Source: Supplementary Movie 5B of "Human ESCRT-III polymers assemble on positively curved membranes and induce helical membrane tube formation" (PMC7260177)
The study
The authors mix purified human ESCRT-III proteins (CHMP4B, CHMP2A, CHMP2B, CHMP3) with artificial membranes, and use fluorescence microscopy, cryo-electron microscopy and high-speed atomic force microscopy (HS-AFM) to ask how membrane shape and protein assembly affect each other. There are no cells.

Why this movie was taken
It is one of two examples of a single small lipid vesicle held on mica and scanned by HS-AFM in buffer. The vesicle was first incubated with CHMP4B (2 µM in the Methods), then C-terminally truncated CHMP2B was added (1 µM); the movie's own legend words these additions inconsistently. Nothing is fluorescent: the false colours show AFM topography, presumably from dark (low) through purple, red and yellow to white (high); no height scale is given. The green and yellow words are only labels. Single panel, 1 frame per s, printed clock 0 to 472 s, scale bar 100 nm. The moment of CHMP2B addition is not marked.

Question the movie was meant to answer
Does the vesicle's shape change or stay the same with both proteins present, and if it changes, where, when and how?

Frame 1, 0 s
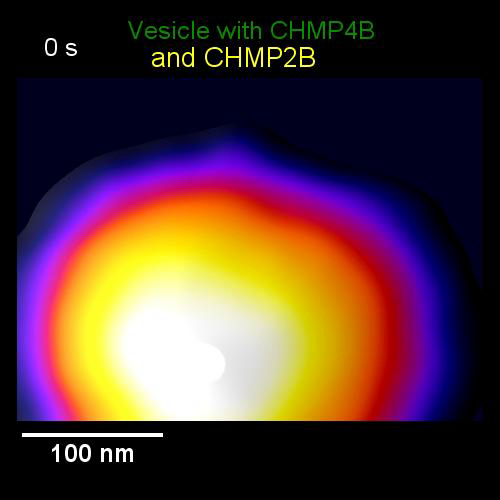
The object is a closed lipid bilayer stuck to mica, with ESCRT-III proteins supplied from outside, so they meet its convex face. In cells, ESCRT-III monomers polymerise on membrane and help remodel and cut narrow necks, usually from inside the neck. From other work, CHMP4B is the main filament former, often making flexible spirals, while CHMP2B joins these polymers and may stiffen or reorganise them; removing its C-terminal region relieves autoinhibition and favours assembly. The energy to bend the bilayer must come from protein binding and polymerisation, working against membrane tension, bending stiffness and adhesion to mica. The experiment asks whether that balance lets the two proteins deform the vesicle.

At the start, the vesicle is intact enough to stand as a single smooth dome, roughly 300 nm across at its base and highest near the middle, with part of it outside the scanned area. Its outline is not perfectly round: the rim has one shallow, blunt point, with a slightly flattened flank beside it. That could be an early protein-induced deformation, uneven adhesion or tip broadening; one frame cannot decide. No tube or resolved filament is visible, so neither protein's binding can be read directly from this topography.

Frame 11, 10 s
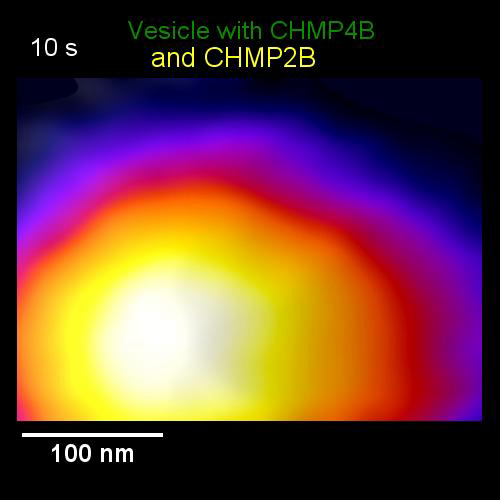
The vesicle keeps its domed form for the first several seconds, with no tube or bud growing from it. The blunt point on its rim does not develop: it sharpens slightly, gives way to a low, uneven skirt, and is nearly smoothed out by 8 s. This weakens the idea that it was the start of a protein-driven protrusion; a soft, weakly held membrane edge, or loosely attached material there, would fit better.

The larger change comes late and fast. The summit reads lower at 8 s, and by 10 s the lower flanks reach tens of nanometres further out, with gentler slopes. The bilayer may be flattening and spreading on the mica as adhesion outweighs its tension, perhaps helped by ESCRT-III binding. However, so abrupt a change on several flanks could also come from altered tip contact or scanning force. Only persistence in later frames would make it a real remodelling step.

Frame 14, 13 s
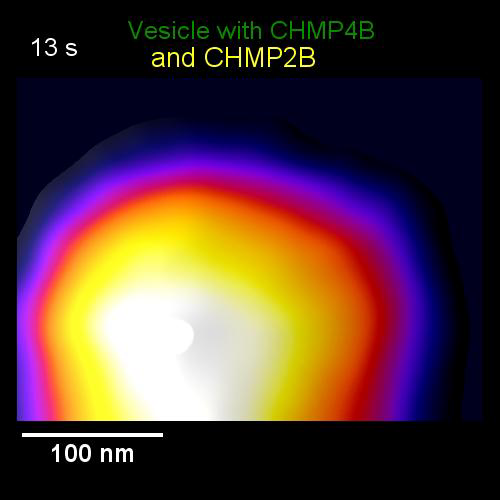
The vesicle does not stay spread: its outer contours draw back within about two seconds, leaving a more compact dome with steeper flanks. This weakens my suggestion of adhesion-driven flattening, because a bilayer gaining contact with mica would not normally give it up so quickly. A soft vesicle being pushed or poorly tracked by the tip, or a shift in the height baseline, explains the brief skirt better. A blunt point on one flank at 11 s also fades by 13 s, so it is not a growing bud.

As the base contracts, the summit reads higher, and by 13 s the high region has become a ridge running out of the scanned area, while the flanks narrow in that direction. The vesicle may be elongating, or it may have shifted or tilted on the mica. ESCRT-III polymer could favour an elongated shape, but no filament is resolved, and one frame of the ridge cannot show that the proteins caused it.

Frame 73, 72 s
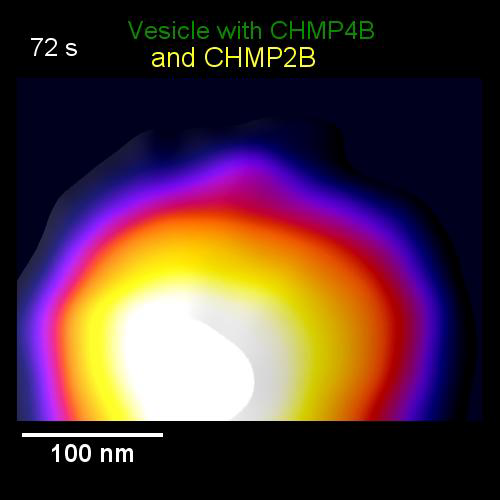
The vesicle has a local deformation that keeps returning to one place: a blunt corner starts as a slight bulge by 23 s, is clear from about 33 to 44 s, is almost smoothed away around 46–50 s, and then returns, sharpest from about 63 to 72 s. Loose debris would not be expected to return to the same site, and by 72 s the corner involves the mid-height flank as well as the lowest edge, so it probably belongs to the vesicle.

The corner's tip stays nearly in place while the neighbouring upper flank draws back 10–15 nm and the whole dome shifts the same way. At 60–72 s it therefore stands about 10 nm further from the upper dome than at 23 s. The membrane may be pinned there, by mica adhesion or an ESCRT-III patch that stabilises bent membrane, while the body settles or drifts. Its fading suggests that the patch, if there is one, is still soft or incomplete. Tip drag remains possible, and no filament or tube is visible.

The 13 s ridge was not steady elongation: the summit rounds by 23 s, is ridge-like again at 37–42 s, then rounds once more.

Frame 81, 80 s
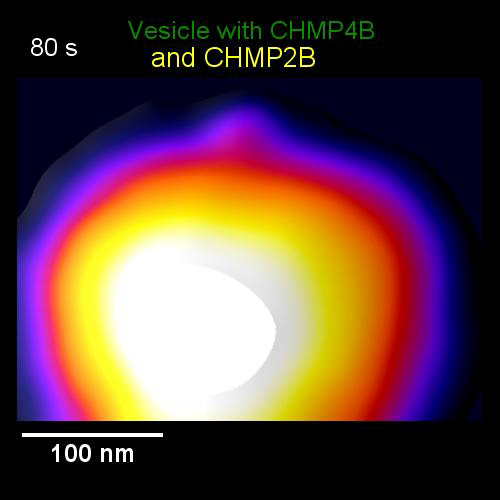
The vesicle's returning corner now stands out more as a small nub. By 73 s the membrane beside it dips inward on at least one side, and by 80 s on both, so a blunt corner has become a narrower projection. It still reaches about as far beyond the mid-height flank as at 72 s, so it has narrowed rather than lengthened. Local ESCRT-III assembly could hold such a tightly curved membrane, but an adhering particle or distortion by the tip could look similar, and its shape flickers from second to second.

Between 79 and 80 s the dome and nub jump about 35 nm together. Such a near-rigid move is more likely a shifted scan area or vesicle sliding than remodelling. The nub therefore belongs to the vesicle or is firmly attached; whether it is pinned to mica stays open. More of the summit is now in view, rounded rather than drawn into a tube.

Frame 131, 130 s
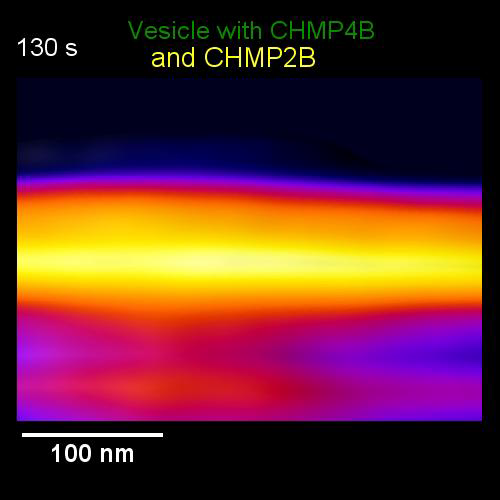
The vesicle is still a dome through 127 s, but its nub comes and goes. The nub is distinct until about 93 s, almost smoothed away from 97 to 117 s, sharp at 122 s, blunted at 124 s, and sharp again at 126 s, at about the same rim site. That return suggests a local weak or anchored spot, perhaps an ESCRT-III patch or a pinning point on mica, where soft membrane yields to the tip in some scans. A growing bud would be expected to lengthen, and this one has not.

The summit reads somewhat lower at 122 s but is high again at 126 s, so the vesicle is not deflating.

The dome then disappears in stages. At 128 s its summit reads low and its edge is ragged; at 129 s its upper part is still a dome while the rest is pulled out sideways; at 130 s only a band about 90 nm wide crosses the whole field. The band resembles a tube, but its near-straight edges and streaks probably run along the tip's fast scan lines, and the 129 s image breaks up along the same direction. Lost tracking therefore explains it better than ESCRT-III tubulation. Later frames must show whether the vesicle survives.

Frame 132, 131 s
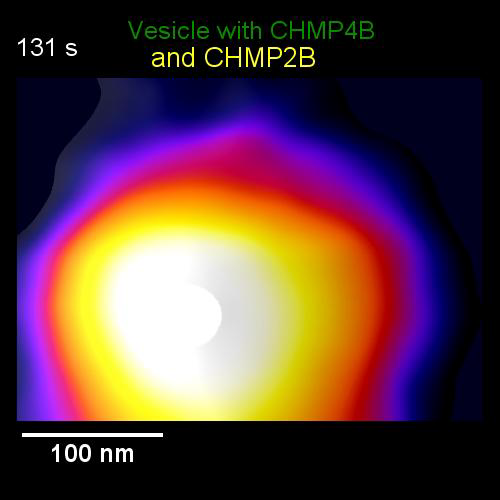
The vesicle is still there: within one second the band gives way to a closed dome, about 240 nm wide at mid-height, with a rounded summit and no tube. A bilayer drawn into an ESCRT-III-coated tube would be unlikely to regain this form so quickly, so the 130 s band was almost certainly a tracking failure, and the membrane survived it without obvious rupture or collapse.

The summit is again at the top of the height range, as it was just before the dome was lost, so there is no sign that contents leaked out, although the height baseline may have reset. A blunt point also marks the rim, apparently where the nub was. Its recovery with the dome favours a feature of the vesicle itself, such as a pinned edge or ESCRT-III patch, over loose debris, but it remains short and broad.

The summit sits off-centre, with one flank steeper than the other, and the body narrows toward the edge of the scanned area. This may be an uneven vesicle shape, tilt or tip lag; one scan cannot show protein-driven remodelling.

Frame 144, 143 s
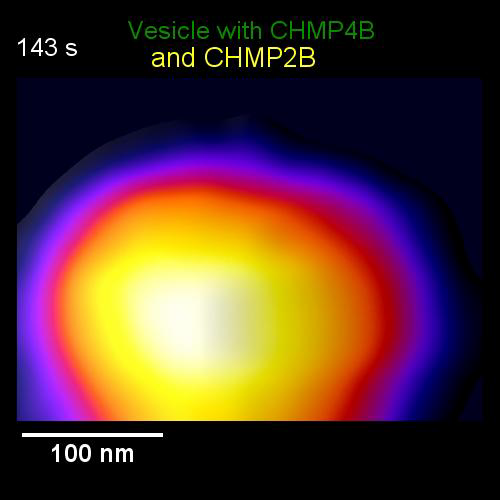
The vesicle holds its rounded, closed shape over these 12 s, with no tube or lasting constriction, so any CHMP4B and CHMP2B on its surface is not visibly driving net remodelling. Its mid-height width stays near 230–240 nm, and its flanks still converge toward the edge of the scanned area, as expected for a rounded body whose widest part is in view.

The rim point was a real recovered nub: at 132 s it is narrow and sharp on an otherwise smoothly traced dome, so poor tip contact alone does not explain it. One second later it is almost gone. Membrane bent by a firm protein coat would be unlikely to flatten that fast, so the nub probably yields to the tip or turns out of its reach. A low shoulder reappears nearby at 135 and 141 s and weakens again each time, which allows a soft or pinned spot, or a small, incomplete ESCRT-III patch, but not steady growth.

The summit reads lower at 137 s, recovers by 139 s, and is lower again at 143 s. This reversibility fits a compliant membrane under varying tip force, or baseline shifts, better than progressive deflation.

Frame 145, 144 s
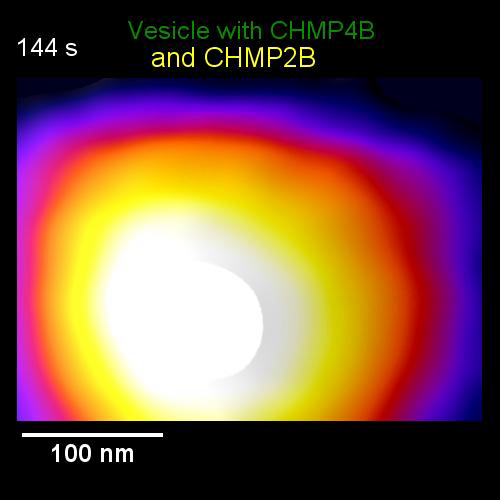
The vesicle reads larger in every visible direction within one second, but it is unlikely to have truly grown. Its mid-height width rises from about 230 to 270 nm, its rim reaches roughly 15–30 nm further out, and its summit now exceeds the top of the height range. A spherical bilayer widening this much would need over a third more area, whereas lipid membranes generally tolerate only a few percent stretch before rupturing, and no neighbouring membrane is seen fusing. Simple flattening on mica would lower the summit, not raise it. A height-baseline shift or lighter tip force on a soft vesicle therefore fits best, although fast relaxation of a compressed vesicle could contribute.

The outline is also squarer, with a flattened flank between two broad shoulders. ESCRT-III could stiffen membrane unevenly, but no filament, tube or bud is resolved, and these shoulders must persist to count as remodelling.

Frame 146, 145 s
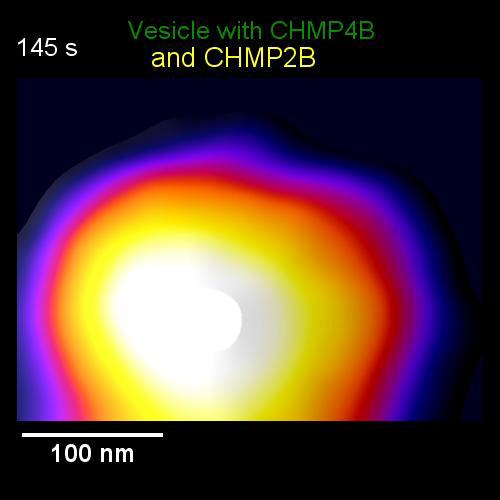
The vesicle returns to nearly its earlier size within one second, so the enlargement at 144 s was not growth. Its mid-height width falls from about 270 to 240 nm, and its flanks draw in by roughly 10–30 nm on all visible sides. The dome remains closed and its summit still reaches the top of the height range, though over a smaller area, which argues against rupture or a large loss of contents. A passing height offset or change in tip force on a soft vesicle explains this better than ESCRT-III assembly reversing so fast.

The squarer outline does not fully persist: one shoulder rounds off, while the other remains, separated by a shallow dip from a low, blunt point on the rim. That point may be the intermittent feature seen before, again fitting a pinned or locally stiffer patch, possibly with bound CHMP4B and CHMP2B. It is still short and broad, and neither a filament nor a tube is resolved.

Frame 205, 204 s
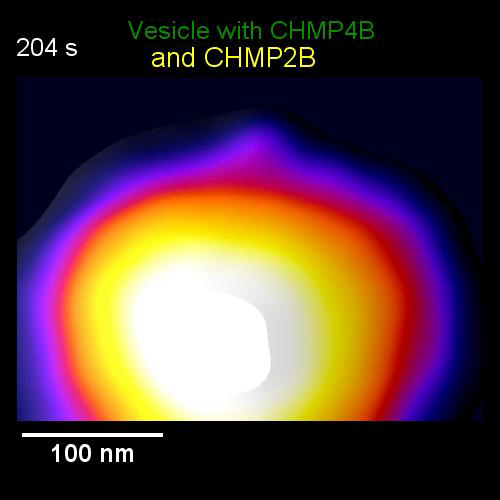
The vesicle keeps its closed, rounded body, but the small nub on its rim is re-established and now holds. It sharpens from the blunt point at 145 s to a distinct nub by 155 s, then appears at the same rim site in every view to 204 s, roughly 10 s apart. My label "intermittent" no longer fits this stretch, although brief fading between views could be missed.

The nub projects about 10 nm further beyond the mid-height flank than at 145 s. Most of this gain comes by 165 s, with no steady lengthening afterwards, and the flank below it has drawn back while its tip stays nearly level. The nub also shifts sideways with the body, which weakens strict pinning to mica. A local ESCRT-III patch could stabilise such bent membrane; an attached particle remains possible.

Elsewhere, net remodelling is absent: mid-height width stays near 240 nm, and both the lower summit at 174 s and straighter flanks at 194 s reverse.

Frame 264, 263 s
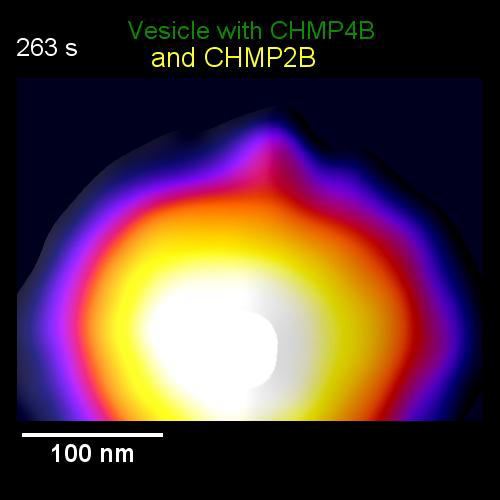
The vesicle's nub becomes a taller and longer part of its surface while the rest of the dome barely changes. The nub stays low through 229 s, then at 230 s its mid-height contour moves outward by well over 10 nm within about a second, and it stays raised through 263 s. The summit does not rise with it and flanks away from the nub keep their slopes, which argues against a height-baseline shift. Around the same time a faint shoulder appears about 60 nm along the rim; it is visible at 242 s and again at 263 s.

The nub's tip hardly moves within the scanned area, but the dome draws back from it. Measured from the upper dome, the tip therefore reaches about 12 nm further by 263 s than at 204 s, whereas other flanks change by only a few nanometres.

A sudden rise that then holds could be a bent patch snapping into a new shape; in other work, spirals of yeast Snf7, the CHMP4B relative, buckle on soft supports and deform the bilayer (PMC9023468). A CHMP4B/CHMP2B assembly that thickens or stiffens the nub would also resist the tip better, so a soft spot that simply yields to it now fits less well. Trapped protein or lipid, or membrane pinned to mica while the body slides away, remains possible. No filament or tube is resolved.

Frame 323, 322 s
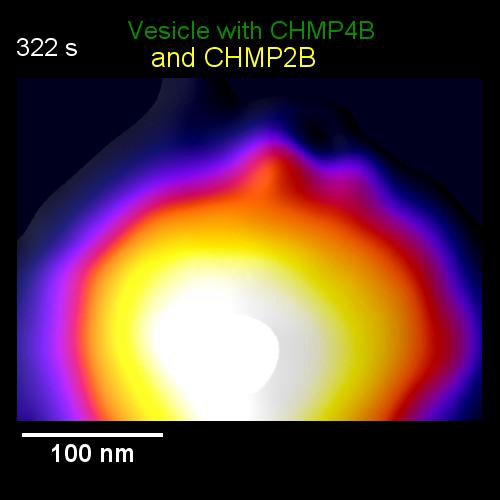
The vesicle keeps deforming on its nub side over this minute without forming a tube. The second, smaller bump about 60 nm from the nub grows out of the faint shoulder seen from about 240 s; it is clearer at 308–312 s and taller at 322 s, with a dip separating it from the nub. Two bent sites would fit separate CHMP4B/CHMP2B patches, or one assembly with uneven coverage, but attached material could look the same, and the proteins themselves are not resolved.

The nub reads higher at 302 s, lower at 312 s and highest at 322 s. Its tip stays almost still in the scanned area, but the whole dome goes on shifting away from it, so relative to the upper dome both bent sites reach several nanometres further out than at 263 s. Flanks away from them lengthen by only about 3 nm. This part of the membrane is therefore being drawn out slowly, either by protein assembly or because its edge is held on mica while the body moves.

At 322 s the mid-height width also rises to nearly 250 nm, a low skirt spreads outward and one flank straightens, without a higher summit. The straightening had come and gone around 302 s, so changing tip contact with a soft vesicle probably contributes; the second bump's extra height at 322 s also needs confirmation.

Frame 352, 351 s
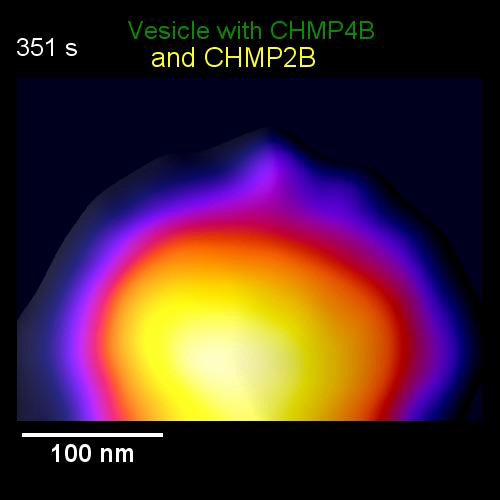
The vesicle now carries two stable bent sites on an otherwise closed dome: the second bump stays beside the nub, separated from it by a dip, in every view through 346 s. That persistence supports a real surface feature rather than a passing scan effect, and fits neighbouring CHMP4B/CHMP2B patches or attached material. Neither site extends, and the nub's height falls and partly recovers, so its peak at 322 s was not a growth step. The low skirt at 322 s shrinks by 332 s, as expected for unsteady tip contact.

Between 346 and 351 s the summit, nub and second bump all read lower together, and mid-height width falls from about 245 to 215 nm. The nub still marks the rim, so the bent membrane has not clearly flattened out. A height-baseline shift or harder tip pressing explains this common drop best; partial deflation is possible if it lasts. A smaller summit drop at 332 s reversed by 336 s.

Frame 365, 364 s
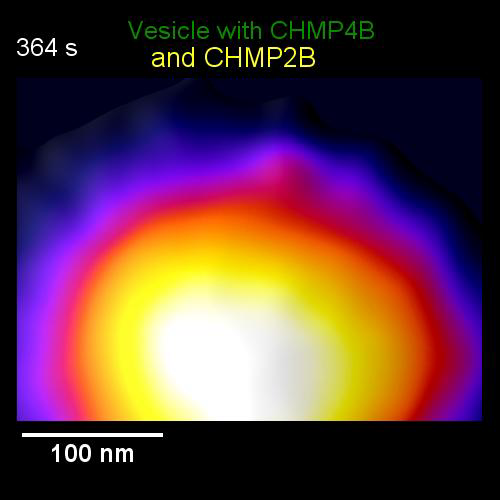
The vesicle was not deflating at 351 s: by 353 s its summit, nub and second bump all read high again together, and mid-height width is back near 240 nm. That supports my baseline or tip-force explanation. Through 362 s both bent sites then stand out sharply with a dip between them, without lengthening, as expected for stable CHMP4B/CHMP2B patches or firmly attached material. The low skirt beside the nub comes and goes.

Between 362 and 364 s the dome broadens to about 255 nm, mostly on the flank away from the second bump, and its lower slopes become gentler. The nub's tip does not advance with the flank, so the nub looks partly absorbed, and the second bump fades to a shoulder. Because the summit does not rise, the membrane may be flattening and spreading on the mica, possibly as proteins alter its stiffness or adhesion. However, the similar spread at 10 s reversed, so poor tip tracking or harder pressing remains at least as likely until this persists.

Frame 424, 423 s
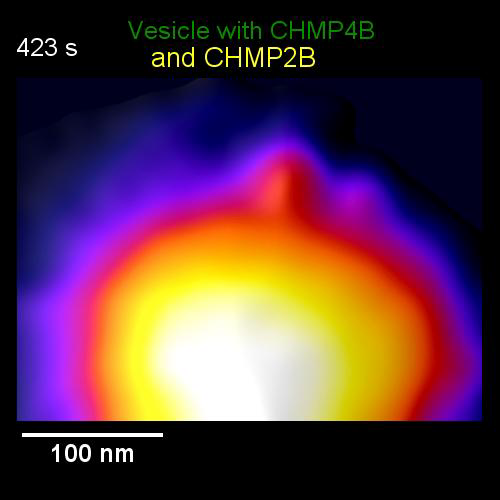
The vesicle did not flatten onto the mica: by 365 s the spread of 364 s has already drawn in, and mid-height width is back near 240 nm by 374 s. It was another brief loss of tip contact or shift in force, not adhesion-driven remodelling.

From 366 s both bent sites stand taller than before 364 s, with a deep dip between them, and they are most prominent at about 385–394 s. The second bump sinks again after about 406 s, and by 423 s the nub is also lower, so the gain is only partly kept. Their positions and spacing hold and neither keeps lengthening, as expected for CHMP4B/CHMP2B patches that hold local curvature and change in height or stiffness; firmly attached material remains possible.

At 390 and 394 s, and again at 402, 404 and 406 s, the flanks, bumps and surrounding support all swell outward and shrink back a second later. No bilayer could gain and lose area at that rate, so these are height offsets or poor tip tracking. Between them a slower change remains: a low skirt beside the flank away from the second bump is higher and wider than before 364 s, while the surroundings beyond the second bump stay low. Protein or lipid may be collecting there, or the tip may be following that flank poorly.

The lower flank on the second bump's side carries a blunt corner, sharpest at 394 s and softer by 423 s, too variable to call a third site. No tube or filament is resolved.

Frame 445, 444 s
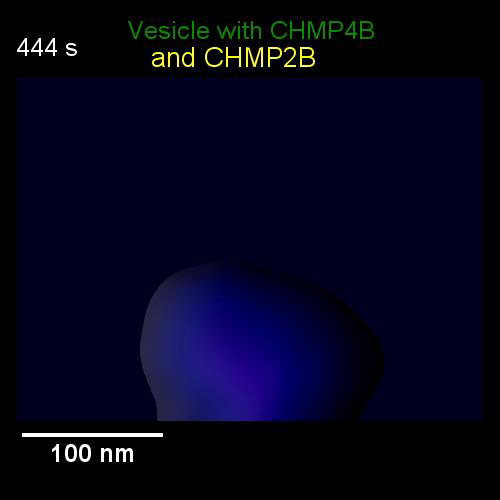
The vesicle holds its closed dome and keeps its nub through 440 s, then almost vanishes from the topography by 444 s. Until then net remodelling is absent: the second bump alternates between a distinct bump and a shoulder, and the summit dips at 437 s but is high again at 440 s, so neither bent site is extending and the vesicle is not steadily deflating.

At 444 s only a low, smooth cap about 170 nm wide remains, and nub, second bump and surrounding skirt are all below the displayed height range. The cap lies where the upper dome was and has a similar rounded, narrowing outline. That fits the tip reaching only the vesicle's top, or a large height offset, better than membrane loss. A ruptured vesicle would be expected to spread into a wider, flat bilayer patch on mica, and ESCRT-III scission should leave a neck or separate fragments; neither is seen. Sudden collapse or partial detachment remains possible until later frames show whether the dome and its bent sites return.

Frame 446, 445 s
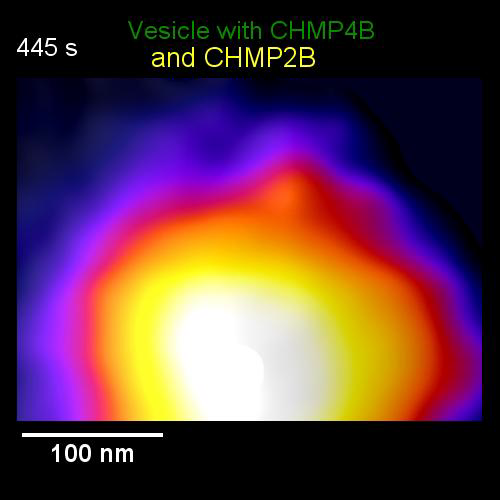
The vesicle survived: within one second the full dome is back, about 245 nm wide at mid-height, with its summit again at the top of the height range. A ruptured or collapsed bilayer would not be expected to reseal and refill that fast, so the cap at 444 s was a loss of tip tracking or a height offset, and the collapse or detachment I left open can be dropped.

Both bent sites return with the dome. The nub stands out clearly, and the second bump is a lower shoulder roughly 60 nm along the rim, the same spacing as before. Their reappearance in place argues against loose debris and fits features held by the membrane itself, such as CHMP4B/CHMP2B patches or firmly attached material. Neither has lengthened, and no neck, fragment or tube is seen, so there is no sign of scission. The low skirt is uneven around the rim, probably because the tip is still regaining contact.

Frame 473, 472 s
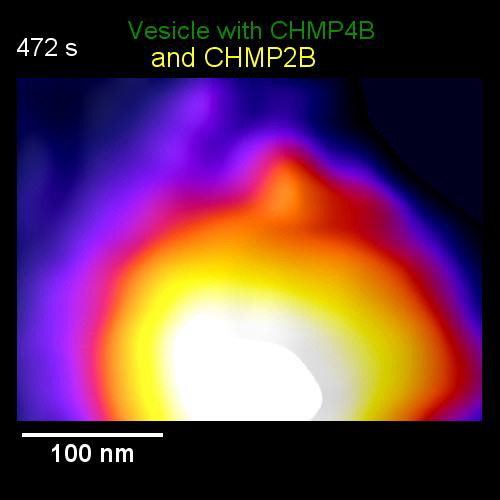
The vesicle ends the movie as a closed, rounded dome that keeps both bent sites but develops no tube, neck or fragment. From 450 to 468 s the nub and second bump hold their positions and spacing, with a dip between them. A faint wisp beyond the nub's tip at 454 s is gone by 458 s, so it is not the start of a tube; loosely attached material or unsteady tip contact could produce it.

At 472 s the nub reads taller and about 10 nm longer, but the second bump, summit and part of the surrounding support also rise, so a height offset explains most of this apparent growth.

Over the whole movie, the clearest lasting change is on one side of the vesicle. Measured from the upper dome, the nub's tip now reaches about 75 nm, against about 43 nm around 150 s, and the second bump stands beside it, while the next flank beyond that bump has not lengthened. The flank on the nub's other side has gained only a low skirt. CHMP4B/CHMP2B patches may hold or draw out curvature there while the rest of the membrane resists bending; small vesicles coated with CHMP2B are stiffer and rougher than bare ones in other HS-AFM work (PMC8033747). Firmly attached material, or an edge held on mica while the body slides away, remains possible. Because both proteins are named from the first frame, CHMP2B's own contribution cannot be separated.

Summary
ESCRT-III proteins added from outside meet the convex face of a lipid vesicle held on mica. To reshape it, CHMP4B/CHMP2B assembly must overcome the membrane's tension, bending stiffness and adhesion. The vesicle stayed a closed dome for 472 s, usually about 240 nm wide at mid-height, and formed no tube, neck or fragment. Its large apparent changes (10, 130, 144, 351, 364, 402–406 and 444 s) reversed within seconds, most within one or two, so tip tracking, scanning force or height offsets explain them better than remodelling.

Lasting change was local and slow. A blunt rim point, visible at 0 s, came and went until about 145 s, then persisted as a nub. The nub rose abruptly at 230 s and stayed raised. A faint shoulder roughly 60 nm away, first seen at about 230–240 s, became a clear second bump by about 310 s. Measured from the upper dome, the nub's tip reached about 43 nm around 150 s and about 72 nm by 350 s, then nearly levelled off. Protein patches could hold these bends, but neither protein was resolved, and attached material remains possible.

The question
The movie answers partly. The dome as a whole keeps its shape and width, and the dramatic frames at 130, 364 and 444 s do not last. One side does change: the nub is held from about 155 s, steps up at 230 s, is joined by a second bump between about 230 and 310 s, and both sites stand progressively further from the upper dome until about 350–390 s. How they form is unclear: the nub's tip stays almost still in the scanned area while the dome shifts away, so protein-driven outgrowth and stretching from a pinned edge look alike.

Whether the proteins cause it is not answered. No filament is resolved, and the label names both proteins from the first frame; in the companion movie (5A) that label appears only after CHMP2B is added, so this recording probably has no period before it. The companion vesicle helps: with CHMP4B alone it shows brief points (144 and 180 s), and after CHMP2B one side gradually narrows to a taper that lasts to the end. Both vesicles thus deform on one side, but two examples without a protein-free movie do not establish cause.

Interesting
The nub's rise at 230 s takes about a second and then holds, while the summit and distant flanks do not change. A bent patch may have snapped into a new shape; yeast Snf7 spirals buckle on soft supports (PMC9023468). A changed tip is less likely because the change is local. Moderate confidence in the step, low in the cause. Test: faster scanning with labelled protein, and force varied across the step.

The rim point at 0 s lies close to where the nub later stands relative to the dome, and the second bump keeps its roughly 60 nm spacing, even after the 444 s tracking loss. A pre-existing defect or bound CHMP4B may have set the site. Small vesicles coated with CHMP2B are stiffer and rougher than bare ones (PMC8033747), so the bumps could be uneven coat rather than bent bilayer. Fairly confident they belong to the vesicle; unsure they are protein. Test: image one vesicle before protein, after CHMP4B and after CHMP2B, with correlated fluorescence.

A low skirt builds up on the flank away from the second bump, slowly from about 300 s and strongly but unsteadily after 360 s, while the surroundings beyond the second bump do not rise. A uniform offset cannot do this. Protein or lipid may be collecting on the mica, or the tip may follow that flank poorly. Low confidence. Test: trace–retrace comparison, varied force and protein-free controls.

